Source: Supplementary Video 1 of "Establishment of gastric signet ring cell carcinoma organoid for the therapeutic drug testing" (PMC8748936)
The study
The authors take tumour tissue from gastric cancer patients, both signet ring cell carcinoma (SRCC) and other types (non-SRCC), and culture the tumour cells in 3D in Matrigel, aiming to obtain organoids. They compare the cultures with the original tumours and test chemotherapy drugs on them.

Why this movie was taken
It is part of the basic description of the cultures. It follows line G06, from a patient diagnosed with SRCC (poorly differentiated, diffuse type, from the body of the stomach); a companion movie follows a non-SRCC line, G04. No drug treatment is mentioned for this movie. It is a single greyscale transmitted-light view with no fluorescent marker, so grey levels do not report any particular molecule. Frames are 3 h apart; the supplement says 72 h, and the printed clock runs from 0d 0h 0m to 2d 21h 0m (69 h). Scale bar 200 µm; the printed field is 0.88 x 0.65 mm.

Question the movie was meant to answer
What happens to the size, shape and appearance of SRCC organoids over about three days in culture?

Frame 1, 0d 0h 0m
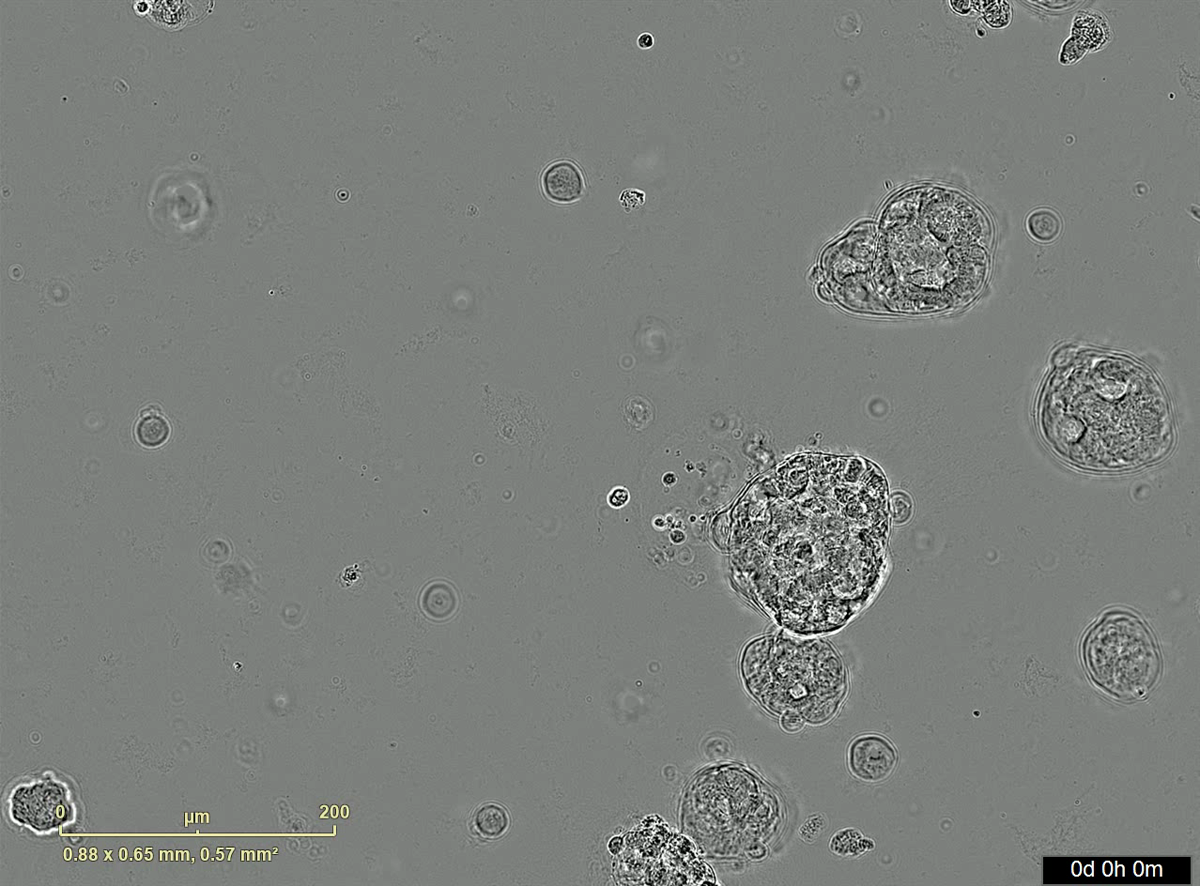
Patient-derived tumour cells from a signet ring cell carcinoma are growing suspended in Matrigel, a laminin-rich gel that stands in for basement membrane and lets epithelial cells survive, divide and organise in 3D. In the stomach, signet ring cells store mucin that pushes the nucleus aside, and diffuse-type tumours often lose E-cadherin-based adhesion, so their cells spread singly or in loose groups. Cultures like this can grow by division or by merging, may enclose a lumen, and shed dying cells. The movie asks which of these G06 does over three days, without drug.

The culture is already established but very uneven. Rounded bodies about 25–35 µm across, probably single cells or very small clusters, sit among multicellular structures of roughly 60–130 µm. Several of these hold together behind smooth outlines, so at least some G06 cells still adhere well. Those toward the right side have paler internal compartments, which could be small lumens or mucin-filled spaces; transmitted light cannot tell them apart. The largest organoid is coarsely granular, packed with cells, and touches a smaller neighbour. Small, dark, refractile particles beside it, and rough granular clumps elsewhere, are probably dead cells and debris. A single frame cannot show growth, so these are the baseline.

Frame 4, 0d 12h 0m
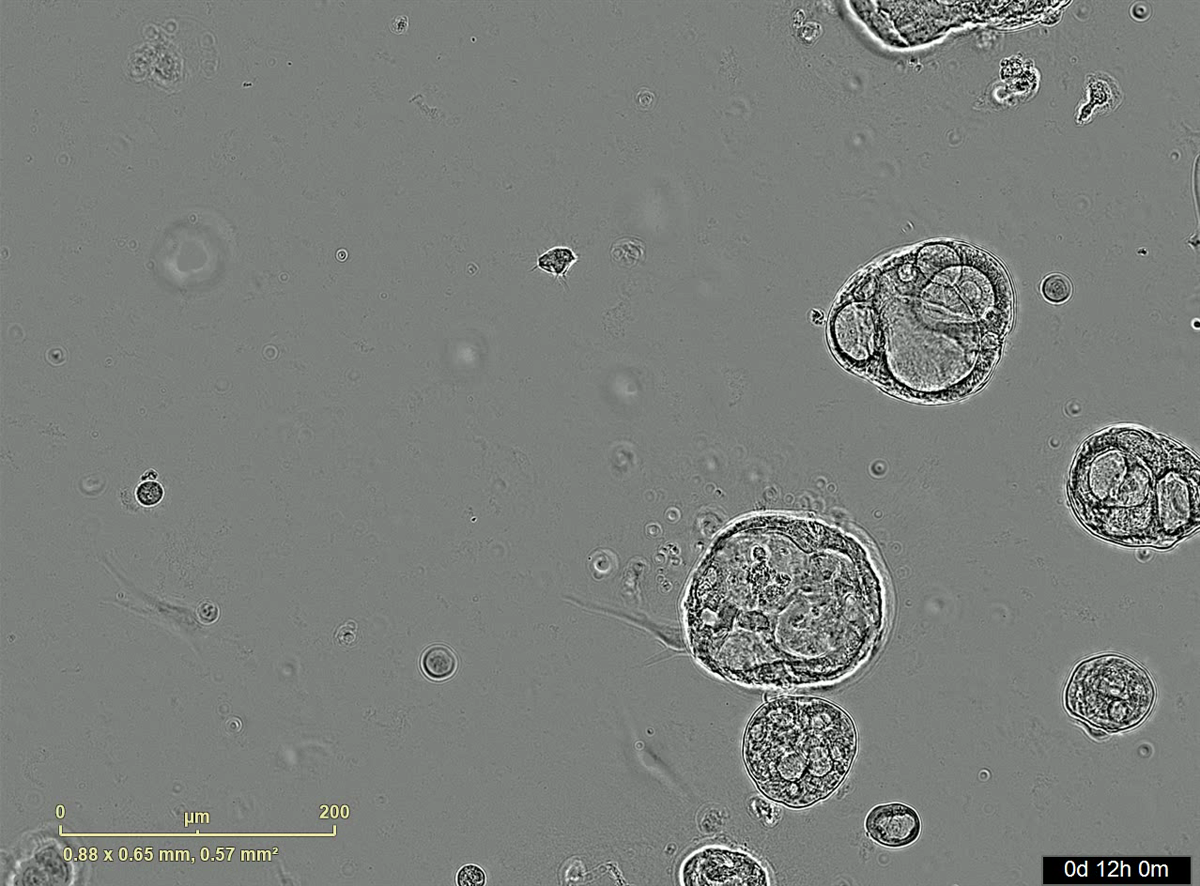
The organoids are hollowing out: cells packed throughout the interior have given way to a rim enclosing several large, clear cavities. In the organoid that began as two lobes, the main cavity widens by 3 h. By 12 h the lobes share one smooth outline but keep separate compartments, the largest about 70 µm across. That is too big for a mucin vacuole in one cell, so the main pale space noted earlier is most likely a lumen. The biggest organoid becomes multichambered only between 6 and 12 h, with dark granules inside that are probably dying cells; part of this clarity may be sharper focus. It broadens only from about 120 to 150 µm, so rearrangement and filling outpace growth. In other epithelial cultures, ion-driven fluid or mucin secretion behind tight junctions inflates lumens.

Spindle-shaped cells also extend, one beside the biggest organoid; they could be stromal fibroblasts or invasive tumour cells. One isolated round cell shrinks and becomes spiky, possibly dying, while others barely change.

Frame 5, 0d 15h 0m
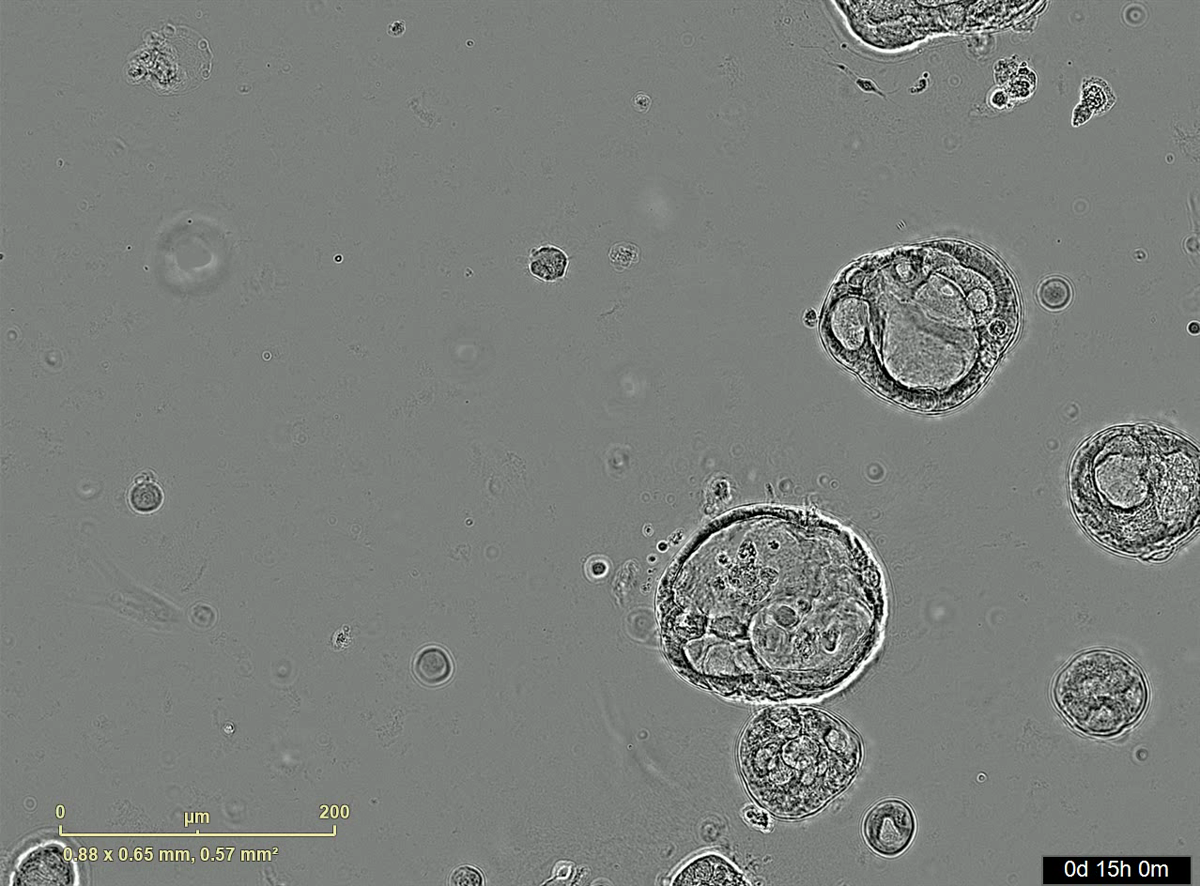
Fluid filling now visibly stretches the largest organoid: it widens from about 147 to 167 µm in 3 h and its cavities enlarge, while its cell rim is not yet clearly thinner. A roughly 25% gain in outlined area is faster than division alone should give, which supports lumen inflation, probably by secreted fluid or mucin behind a sealed epithelium. Dark granules remain clustered inside the main cavity, as expected if dying cells are shed inward and trapped.

Other organoids simplify inside. The formerly two-lobed one loses some fine partitions, and the one at the right edge now shows a larger round cavity in place of several compartments. Lumens are probably merging, as in MDCK and pancreatic epithelial cysts, where several lumens fuse into one and pressure drives the fusion (PMC12238380), though rotation or a focus shift could look similar. The small neighbour touching the largest organoid enlarges slightly but keeps many small cavities.

The isolated spiky cell has rounded and filled out again, so the earlier suggestion that it was dying is weakened. A slender spindle cell appears near the top organoid; its origin is not visible.

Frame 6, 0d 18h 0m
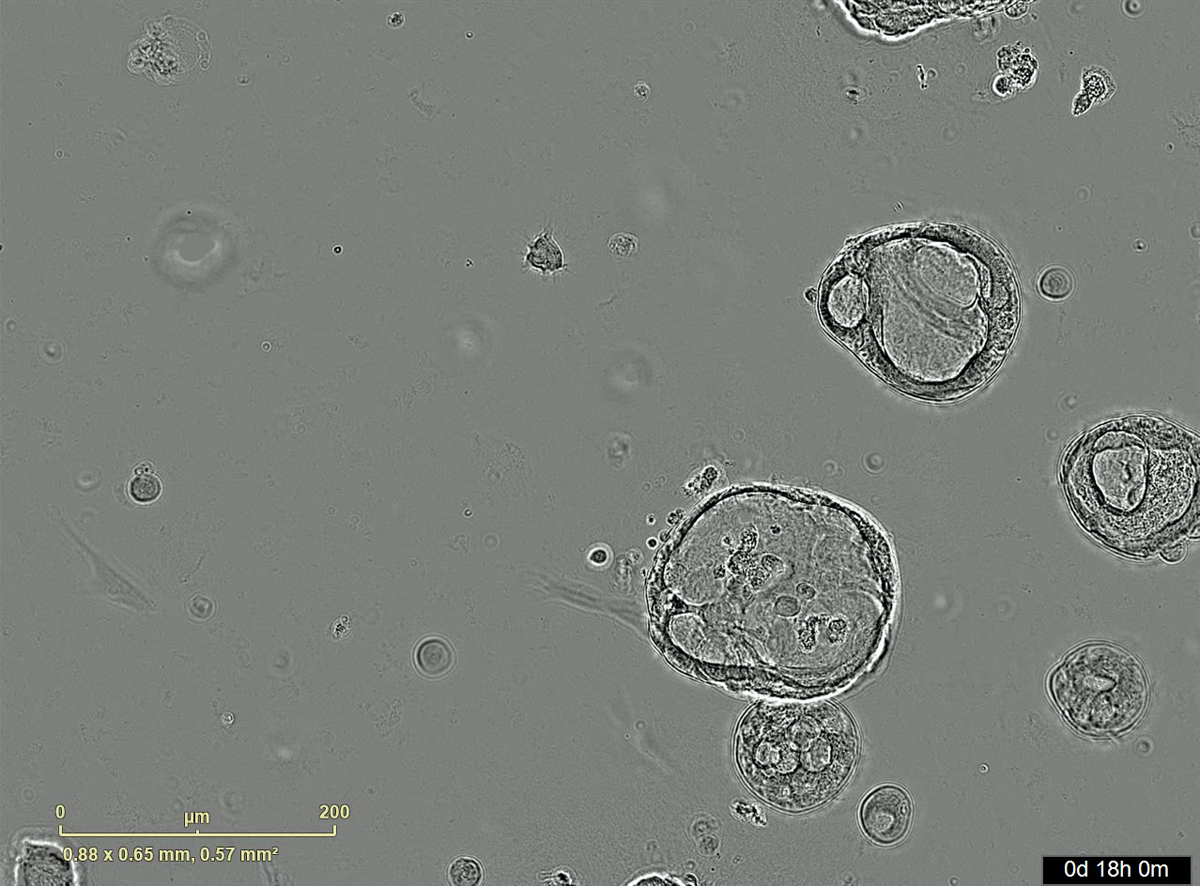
The largest organoid is still inflating, and its chambers now appear to be joining. It widens from about 167 to 182 µm, a gain of nearly 20% in outlined area, and the partition that enclosed its lower cavity is reduced to short ridges projecting from the rim. Continued secretion probably stretches these walls until they open or retract. Dark granular clumps stay inside, consistent with trapped dead cells.

The formerly two-lobed organoid separates merging from swelling: several small cavities along its upper rim disappear and its main lumen becomes simpler, yet its outline grows by only about 4%. Rearrangement can therefore proceed with little net filling, although a tilt or focus shift could hide some partitions.

The isolated cell is spiky again, so it is probably cycling through protrusion and retraction rather than dying. Elongated processes again touch the left flank of the largest organoid, where one already lay at 12 h; whether these cells left the organoid or arrived from the gel is unclear. The slender cell near the top organoid has lost its visible processes.

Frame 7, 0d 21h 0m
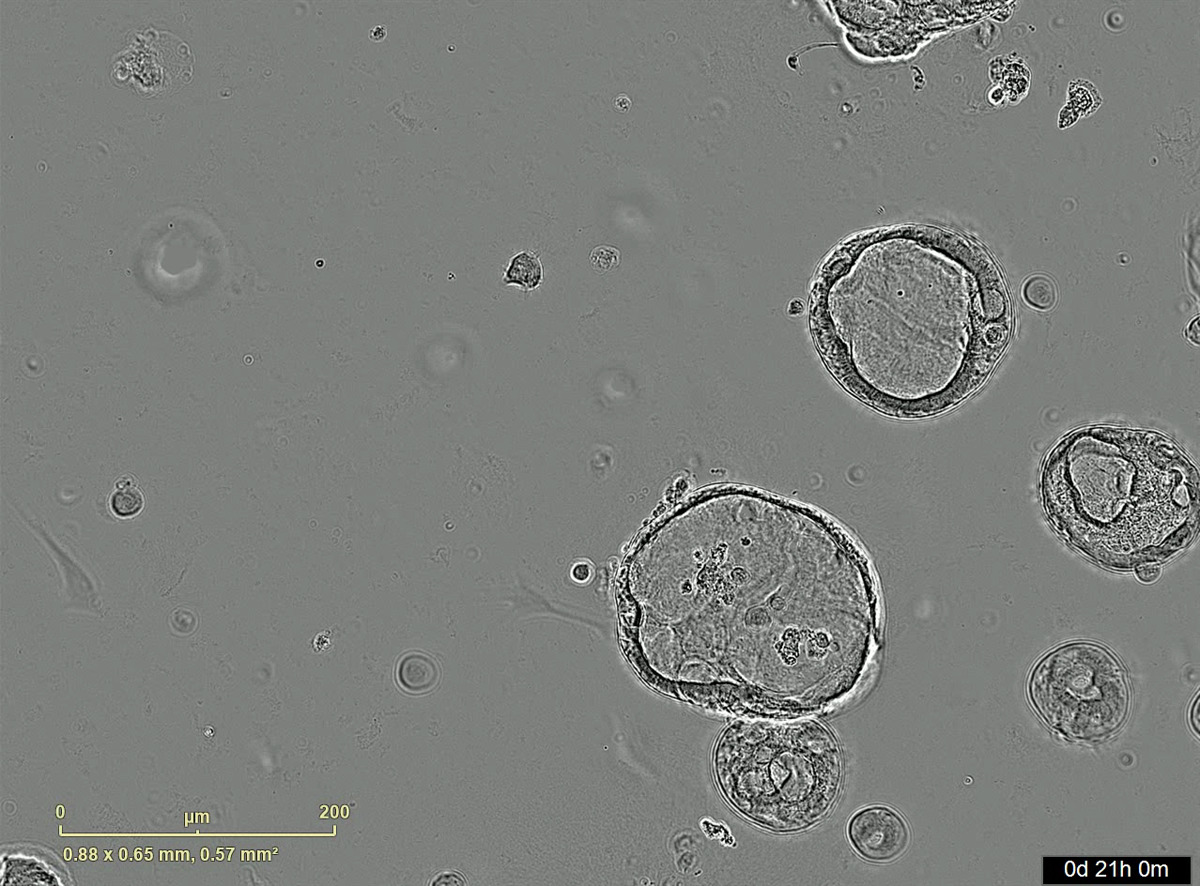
The formerly two-lobed organoid has almost become a simple cyst. The separate left chamber, about 30–40 µm across, and the large inner partitions are gone, leaving one broad lumen inside a fairly even, thick rim with a few small cavities on the right. The pointed outline rounds up at the same time, and the outlined area grows by roughly 10%. Chambers opening into one another under shared fluid pressure would explain both changes better than rotation alone.

The largest organoid keeps inflating, from about 182 to 194 µm wide, or roughly 15% in area, a little slower than before. Its remaining inner ridges flatten, while its granular clumps, probably dead cells, stay trapped. The small neighbour now shows a more central cavity, still partitioned, with little growth.

The isolated cell retracts its spikes again, supporting a cycle of protrusion. The elongated cell beside the largest organoid spreads branched processes, and a thin filament ending in a dark body appears beside the top organoid; its identity is unclear.

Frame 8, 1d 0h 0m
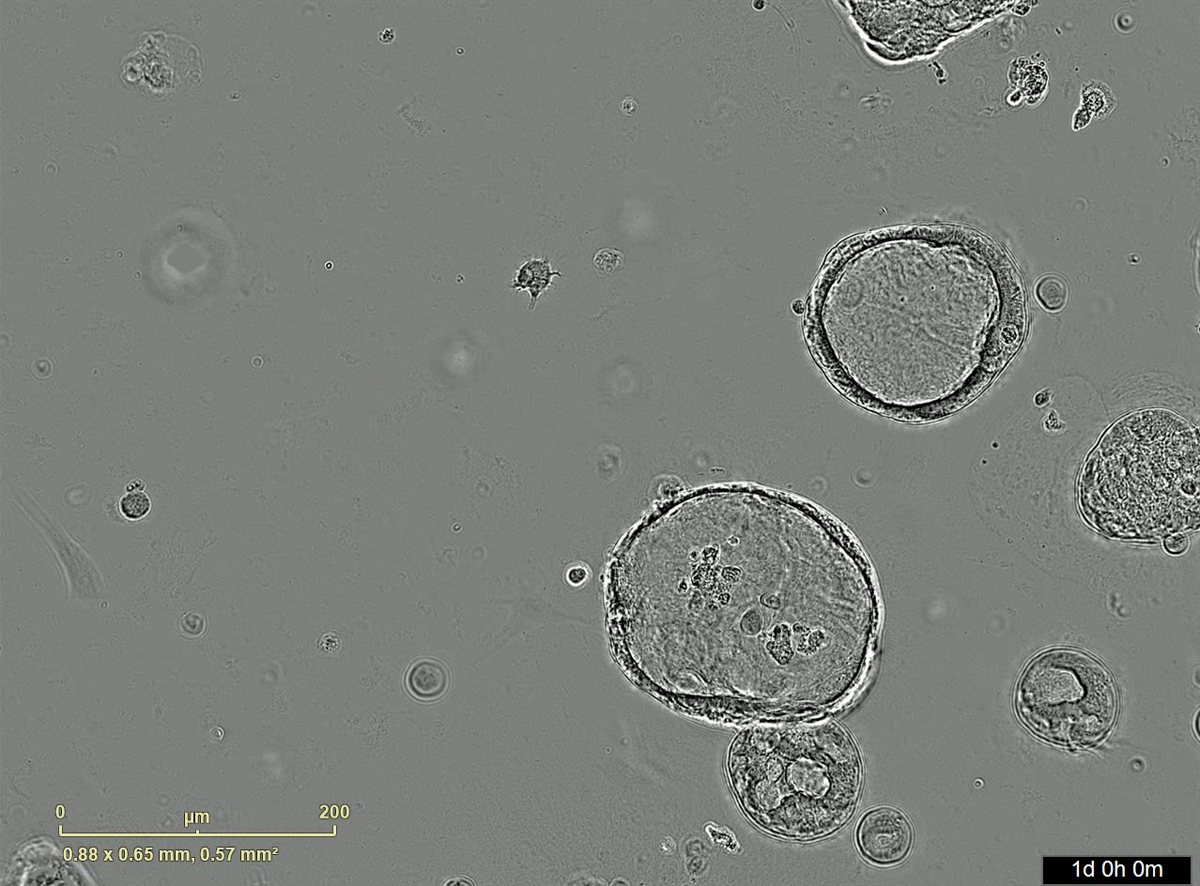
The organoid at the right edge has probably burst and emptied its lumen. Its large cavity disappears, its near edge pulls back by about 25 µm, and it becomes a compact, coarsely granular mass. Beside it, a faintly bounded patch roughly 100 µm across, sprinkled with dark particles and two clumps, now occupies previously clear gel. This is probably expelled fluid or mucin carrying dead cells. Rotation or a focus shift could hide a cavity but would not explain the new material. Once pressure is lost, elastic recoil and cell contraction would fold the wall inward; the breach itself is not visible.

The other organoids keep filling. The formerly two-lobed one loses most of its right-hand cavities and gains about 10–15% in area. The largest slows to roughly 7%, reaching about 200 µm wide, with debris still trapped inside. The compact organoid at lower right opens a wider lumen with almost no outward growth. The isolated cell extends spikes again.

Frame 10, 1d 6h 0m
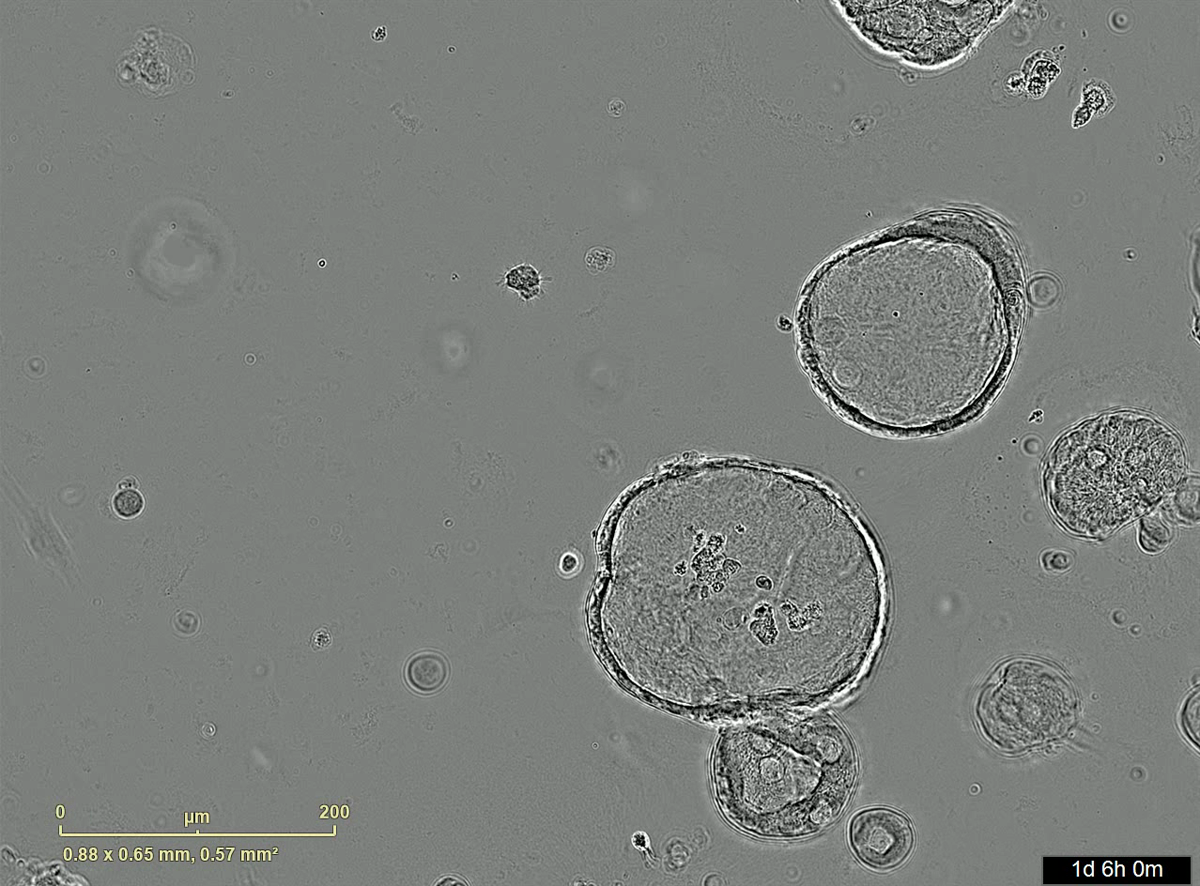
The cyst-like organoids keep inflating while a second organoid loses its cavity, so hollowing in G06 is reversible. The largest widens from about 200 to 217 µm, roughly 15–17% in area over 6 h, with debris still trapped inside. The formerly two-lobed organoid gains similarly, but its wall becomes polarised: most of the rim thins around the expanding lumen, while an upper-right cap thickens. Cells may be accumulating there, or the cyst may have tilted.

By 3 h the lower-right organoid has lost its clear lumen and flattened; by 6 h it is round again but still without a clear cavity. Leakage and infolding are plausible, though no material is seen escaping and rotation could contribute. It and the burst organoid both shift over 20 µm toward the cysts, perhaps as the gel deforms. The burst organoid's expelled patch fades, as dispersing fluid or mucin would, and small pale compartments reappear inside it.

The small neighbour's cavities merge into one larger central lumen by 3 h with little growth.

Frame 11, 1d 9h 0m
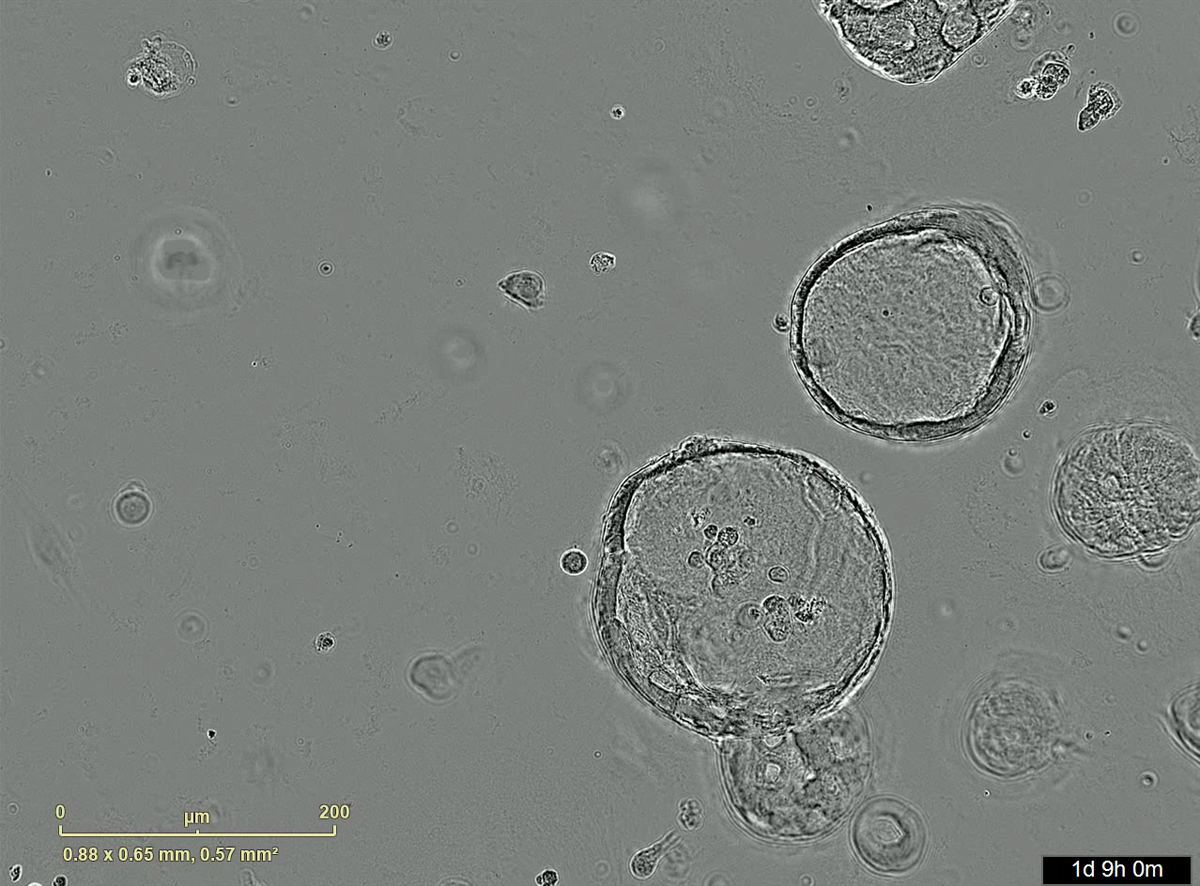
The largest cyst is still filling, but it is now rounding up rather than widening. Its width holds near 217 µm while its shorter axis lengthens from about 194 to 217 µm, roughly 12% in area, as pressure evening out a flattened wall would produce. A cellular layer appears inside the lower-left rim and the left wall looks thicker, so some cells may have shifted or the wall has tilted. The trapped clumps now resolve into separate round bodies; shed cells may be swelling and loosening, though focus contributes.

The formerly two-lobed cyst gains only about 6–10%, and its thick cap now extends down the right side, through cell redistribution or rotation. The burst organoid is smoother and rounder, with fine clefts radiating from its centre: its cells still cohere and may be reorganising, but no large lumen has returned.

The spiky cell becomes wedge-shaped and looks smoother, although softer focus could hide fine spikes. A broad, flat extension lies against a round cell left of the small neighbour; it could be that cell's own process or a separate spreading cell that has reached it. The neighbour's cavity is less distinct, but blur prevents calling this collapse.

